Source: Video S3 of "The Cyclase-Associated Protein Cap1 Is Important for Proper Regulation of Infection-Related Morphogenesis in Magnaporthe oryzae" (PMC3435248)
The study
The authors look for proteins that associate with the adenylate cyclase Mac1, then use gene deletion, domain deletion and fluorescent fusions to test what one of them, Cap1, does in growth, appressorium formation and plant infection. Proteins of the CAP family are known from other organisms to bind adenylate cyclase and actin monomers.

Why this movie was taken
It is the control, without cytochalasin A (CytA, an inhibitor of actin elongation), for a matching movie of CytA-treated hyphae. It shows a vegetative hypha of a transformant expressing Cap1-GFP, probably strain XY61 (CAP1-GFP in the cap1 deletion mutant). Green is Cap1-GFP. The left panel appears to be GFP alone and the right GFP merged with the transmitted-light (DIC) image; the layout is inferred from the frames and a related figure. The printed clock (HH:MM:SS) runs from 0 to 28 s over 29 frames, about 1 s apart. Scale bar 5 µm.

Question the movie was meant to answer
Where is Cap1-GFP in an untreated hypha, and does its distribution change over time?

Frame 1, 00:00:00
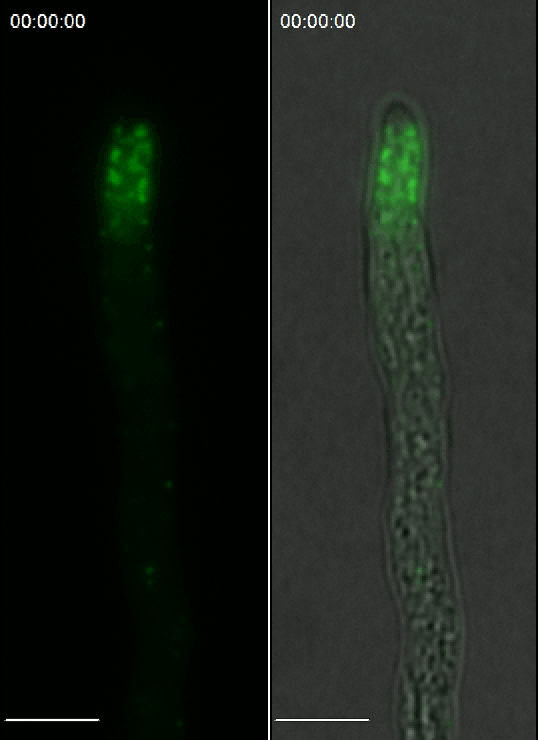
A vegetative hypha of the rice blast fungus extends only at its tip: in filamentous fungi generally, secretory vesicles deliver membrane and wall-building enzymes to the apex, while endocytosis just behind it retrieves membrane and proteins. Short-lived cortical actin patches drive that uptake, and their rapid assembly and disassembly needs a steady supply of actin monomers. CAP proteins in other organisms help recycle those monomers and also bind adenylate cyclase, so Cap1 could link actin turnover to cAMP signalling. This untreated hypha sets the baseline for judging what happens when CytA blocks actin elongation: where Cap1 sits, and how quickly it redistributes.

At the start, the hypha holds most of its Cap1-GFP in a crowd of patches in roughly the first 7 µm. The patches are brightest toward the flanks, and the extreme apex, about 1 µm deep, is nearly empty. This arrangement resembles the subapical endocytic actin collar of other fungi, so Cap1 is probably on actin patches, although no actin marker is shown here. Farther back, the organelle-packed cytoplasm carries only a faint diffuse pool and a few isolated puncta, several near the cell edge. A single frame cannot show whether the patches turn over or the tip is extending.

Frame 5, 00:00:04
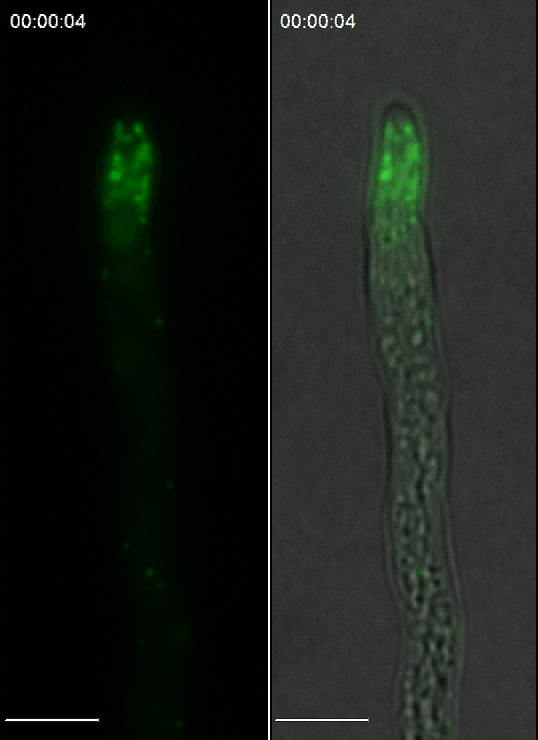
The hypha keeps Cap1 concentrated in its subapical zone while individual patches come and go over seconds, as expected if Cap1 cycles on and off short-lived actin patches. Within the collar, some bright patches on one flank last the full 4 s, although their relative brightness changes. Others fade or merge into their neighbours, and the patches at its front edge regroup. The rear of the collar loses several distinct puncta and is left with a more diffuse signal.

The sparser patches farther back are easier to follow. Two near the cell edge stay almost in place throughout, which suggests cortical anchoring rather than transport. Another appears at 1 s, slides about 0.4 µm rearward along the edge by 3 s and is almost gone by 4 s, while new puncta appear elsewhere. Actin patches in other fungi have a static phase, then a short motile phase before they disappear, so this one may be near the end of its life, but movement through the focal plane would look similar. Organelles shift in the cytoplasm, yet the tip shows no measurable advance, which is unsurprising over 4 s.

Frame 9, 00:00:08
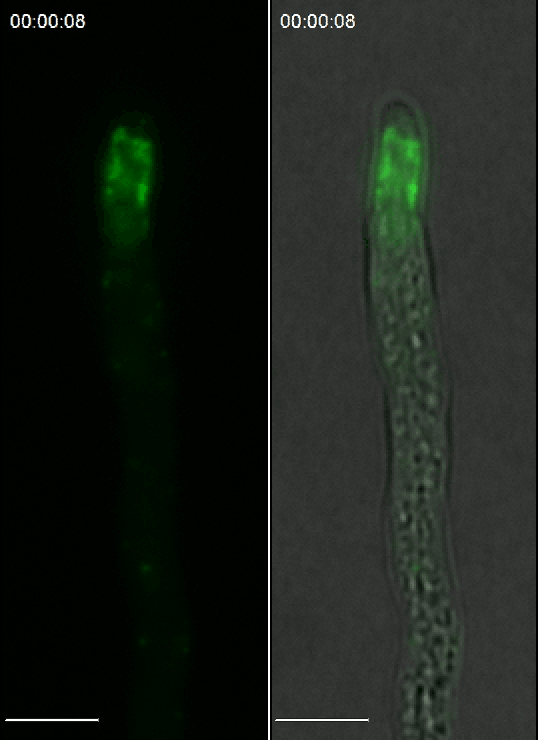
The hypha keeps its Cap1 collar in place while the patches within it turn over, so the steady pattern probably reflects continuous exchange rather than a fixed structure. On one flank, the bright patch that dominated at 4 s fades, while on the opposite flank a patch near the rear of the collar brightens, becoming the strongest in the hypha by 8 s. The front-edge patches rearrange, and the extreme apex stays nearly empty. Any tip advance is still too small to be sure of.

The sparse patches behind the collar give better evidence of turnover. Of the two edge patches that had been stationary, the one nearer the collar steps about 0.4 µm inward between 4 and 5 s, stays bright there until 6 s and collapses to a faint haze by 7 s. The other never leaves its place and fades out by 8 s. In Aspergillus nidulans, actin patches stay cortical for most of a roughly 13 s actin phase, then move inward and disappear (PMC12422587), so the first patch probably shows endocytic internalization. The second fits disassembly at the cortex, or inward movement out of focus. A weaker punctum appears over 1 µm behind the first site at 6–7 s, probably a new patch. At least two deeper puncta remain visible, so a focal shift does not explain these losses.

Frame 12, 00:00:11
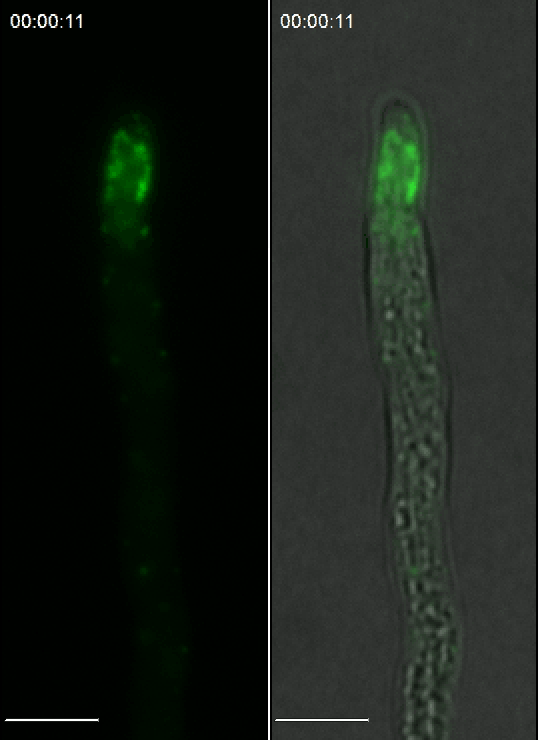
The hypha is recruiting Cap1 to new cortical sites just behind the collar, while the collar itself persists. On one flank, a punctum roughly 1.5 µm behind the brightest zone is faint at 9 s, clearer at 10 s and compact and bright by 11 s. It brightens almost in place, which fits local assembly of an endocytic actin patch with Cap1 joining from the diffuse pool, although arrival from another focal plane is possible. Meanwhile an edge patch on the opposite flank weakens, and one of the two deeper puncta fades while the other stays nearly stationary. Such mixed behaviour is hard to explain by a uniform focal shift or bleaching.

Within the collar, the bright rear patch gains about a fifth in brightness and becomes part of a more continuous cortical band, probably of several unresolved patches. Faint puncta now reach into the apical dome, so Cap1 exclusion there is strong but incomplete. The tip outline has crept forward by about 0.1 µm since the start, the first hint that this hypha is extending.

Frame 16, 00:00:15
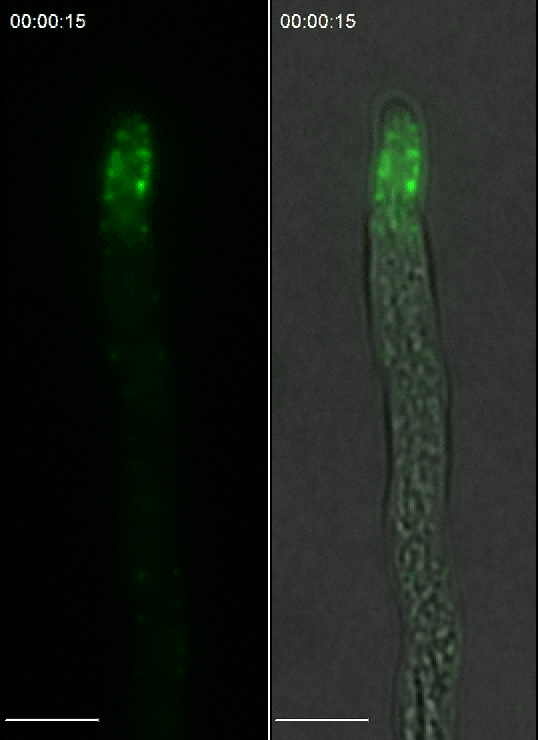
The hypha is remodelling its Cap1 collar from within, and Cap1 patches reoccupy its front edge. Along one flank, the nearly continuous cortical band resolves by 14–15 s into separate patches, supporting the idea that it was several crowded patches. The bright patch at its rear, already the strongest in the hypha, gains about a quarter more signal by 14 s and condenses into a compact spot as its rearward tail is lost. Local recruitment alongside disassembly of neighbours could do this, but a short movement or merging of patches cannot be excluded.

Faint puncta at the collar's front become distinct patches by 15 s, about 1.5 µm behind the tip, where patches also sat in the first 5 s; the outermost apex still holds little Cap1. By now the tip has advanced only about 0.15 µm, while the front patches on that flank lie roughly 1 µm farther forward than at 11 s, so new patch assembly is more likely than the collar being carried by growth.

The punctum that formed behind the collar keeps its place and most of its brightness to 15 s, so it has lasted at least 6 s, compatible with an endocytic actin patch. Farther back, one edge punctum brightens around 13 s and then fades, while another persists, again indicating asynchronous local turnover.

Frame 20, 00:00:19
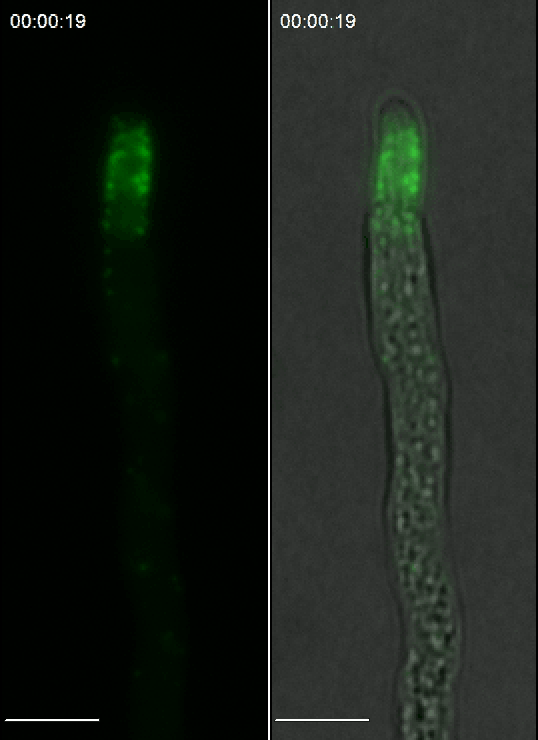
The hypha redistributes Cap1 along its cortex, evening out signal within the collar while a row of sites builds up behind it. The patch that dominated at 15 s stays bright and nearly stationary through 17 s, then weakens and splits at 18 s. By 19 s, several patches of similar brightness line that flank. This fits asynchronous endocytic actin patches, with one disassembling while neighbours still hold Cap1, although Cap1 could also leave before the actin does.

On the opposite flank, small, spaced puncta fill in one after another behind the collar: the foremost is already distinct by 16 s, and two more sharpen behind it at 17–18 s, about 1 µm apart. By 19 s the row spans several micrometres of cortex. Staggered Cap1 recruitment to separate sites explains this better than one focal shift revealing them all at once, though a small change in focus might still contribute. The outermost apex holds little Cap1, and the tip has now advanced about 0.2 µm from its starting position.

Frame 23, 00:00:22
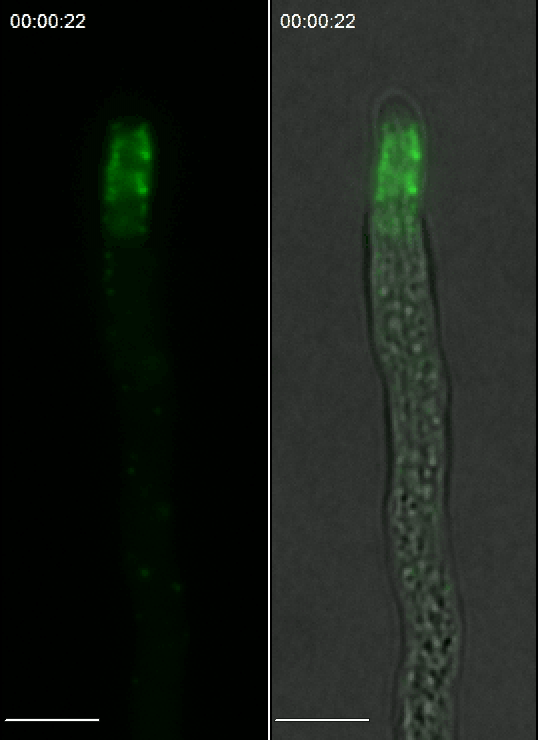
The hypha again concentrates Cap1 at a few cortical sites in the collar, while the row behind it proves more than a momentary flicker. On the flank where several patches matched at 19 s, two compact patches about 2 µm apart stand out by 22 s as their neighbours dim or merge. Uneven recruitment and loss among crowded endocytic actin patches would explain this, though short movements could too. The collar's rear turns more diffuse.

On the opposite flank, the row's rearmost punctum holds its place for the full 3 s while spacing ahead of it changes, which favours anchored patches with individual turnover. Organelle contrast sharpens from 20 s, so focus may affect which patches are seen.

Farther back, one edge punctum is lost after 19 s, another strengthens from 20 s, and a deeper one persists. The outermost apex stays Cap1-poor while the tip continues its slow advance, now about 0.25 µm in total.

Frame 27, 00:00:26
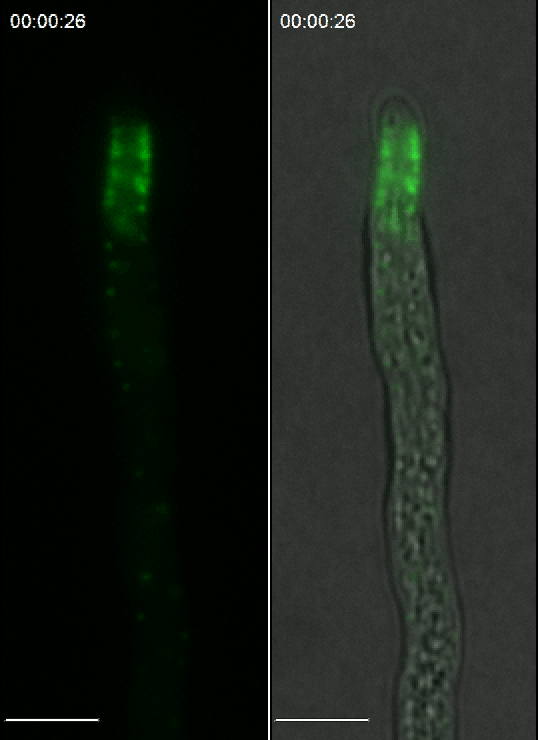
The hypha keeps both Cap1 hot spots in its collar while recruiting Cap1 to the cortex beside them, so some sites hold their signal for seconds within a zone of turnover. The rearward hot spot gains a close neighbour at 23–24 s, which has blended back or gone by 26 s, while the forward one, hardly changed in brightness, joins a longer cortical band as a patch ahead of it strengthens. Just behind them, a faint spot sharpens into a distinct patch at 24 s and remains, reversing the diffuse look of the collar's rear. Local assembly and disassembly of actin patches would explain the additions and the loss, though short movements remain possible.

On the opposite flank, the spacing within the row changes and weaker puncta farther back strengthen, reaching about 8 µm behind the collar. One punctum holds its position throughout, consistent with cortical anchoring; a focal shift may help reveal the others. In older cytoplasm, a bright edge punctum fades by 26 s while a deeper one persists, so the loss is not uniform. The outermost apex stays Cap1-poor, and the tip has advanced about 0.3 µm since the start.

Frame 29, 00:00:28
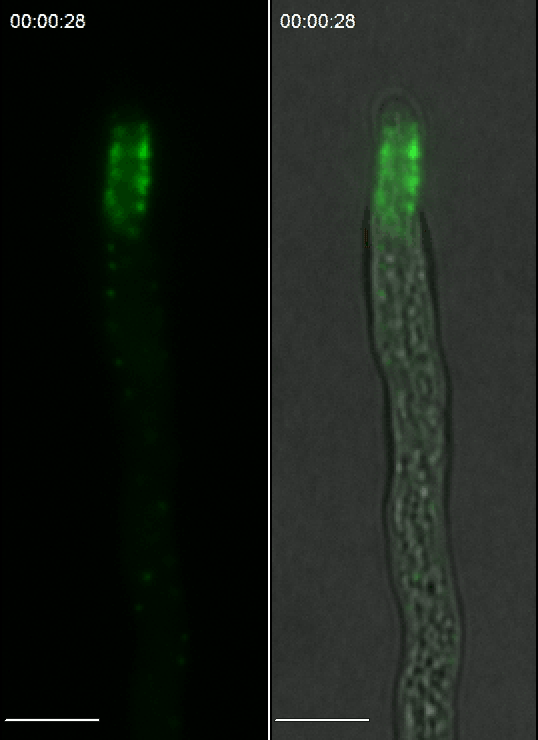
The hypha ends with the same overall Cap1 layout, a subapical collar with sparse cortical patches behind it, while individual sites keep changing. On one flank, the long band resolves by 28 s into a dominant forward patch and a chain of weaker ones; the distinct patch at its rear, present since 24 s, persists. The opposite flank also brightens locally, fitting uneven Cap1 recruitment and loss on actin patches.

Behind the collar, three row puncta hold position. The rearmost dims as it shifts about 0.4 µm rearward and slightly inward, possibly a patch being internalized, though replacement by a neighbour is possible. In older cytoplasm, one punctum is lost, another moves about 0.5 µm tipward, and two edge puncta strengthen, so not every patch is stationary.

Over 28 s, Cap1 distribution is stable regionally but dynamic locally. Meanwhile the apical outline moves forward steadily by about 0.35 µm, some 0.7–0.8 µm/min, while the side walls a few micrometres back barely move. That matches the mean of about 0.8 µm/min reported for wild-type hyphae of this fungus (PMC7098657), so this hypha is probably growing normally behind a Cap1-poor apex, although focal drift may contribute to so small a displacement. Whether actin elongation maintains the Cap1 pattern needs the CytA comparison.

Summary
A fungal hypha grows by secretion at its apex; in other filamentous fungi, a subapical collar of short-lived actin patches drives compensating endocytosis. CAP proteins elsewhere help recycle actin monomers, which such patches consume rapidly, and deleting the Aspergillus nidulans CAP disorganizes the collar and doubles patch lifetime (PMC12422587). Here, Cap1 occupies a similar zone. At 0 s, it is concentrated in patches over about 6 µm, behind a Cap1-poor apex, with a faint diffuse pool and sparse puncta farther back.

The collar persists to 28 s while its patches change within seconds. One edge patch steps about 0.4 µm inward at 5 s and is nearly gone by 7 s, and another fades in place by 8 s. A new punctum sharpens behind the collar at 9–11 s and stays bright to 15 s. One rear collar patch brightens from 7–8 s, peaks as a compact spot at 14–16 s and splits at 18 s, while small patches return to the collar's front. By 22 s, two hot spots stand out, and they persist to 26 s, the forward one brightening by 28 s. A row of cortical puncta builds up at 16–19 s, and part of it remains at 28 s. This fits continuous assembly and disassembly at the cortex, although focus may drift somewhat. The tip advances about 0.35 µm, or 0.7–0.8 µm/min, close to the 0.8 µm/min reported for wild-type hyphae (PMC7098657).

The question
In this untreated, apparently growing hypha, Cap1-GFP sits mainly in a subapical collar of patches. The outermost apex holds little, and scattered puncta lie behind, many along the cell edge. Its regional distribution is stable: the collar is present throughout, with no net loss of signal. Its local distribution changes, most convincingly at isolated patches at 4–8 s and 9–11 s.

The movie answers location and local change clearly for this one cell. It only partly answers how patches change, because crowding, the 1 s interval and possible focal shifts blur turnover with movement. It does not show that the patches contain actin, which needs an actin marker. In the matching CytA movie, Cap1 signal is much less confined to the tip: it is only about twice as bright there as farther back, against about ten times here, with puncta along much of the hypha. That fits a need for actin elongation to hold the collar together, but it compares one hypha with another, under different display settings.

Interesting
1. A deep punctum far behind the tip is visible near the same site in every frame, while edge patches there come and go. It outlasts the roughly 13 s actin phase of Aspergillus patches, so it could be a long-lived structure or a site of repeated recruitment. The position is clear; that it is one object is less certain. Faster z-stacks with actin and endosome markers would test this.

2. The collar ends in two steps, although the cytoplasm is continuous: dense patches stop about 5.5 µm behind the tip, and a dimmer zone follows to about 7.5 µm. A cortical domain may restrict patch formation, with a locally enriched Cap1 pool just behind it. The two steps are clear; the cause is a guess. Imaging Cap1 with endocytic coat and polarity markers in growing hyphae would test it.

3. On one flank, front patches sit about 1.5 µm behind the tip at 0–5 s, lie farther back at 8–11 s and return by 15 s, shifts of up to 1 µm while the tip advances under 0.2 µm. The front of the endocytic zone might fluctuate with pulses of secretion. Confidence is low, because few patches are involved and focus may vary. Volumetric imaging with a secretory vesicle marker over several minutes would test it.

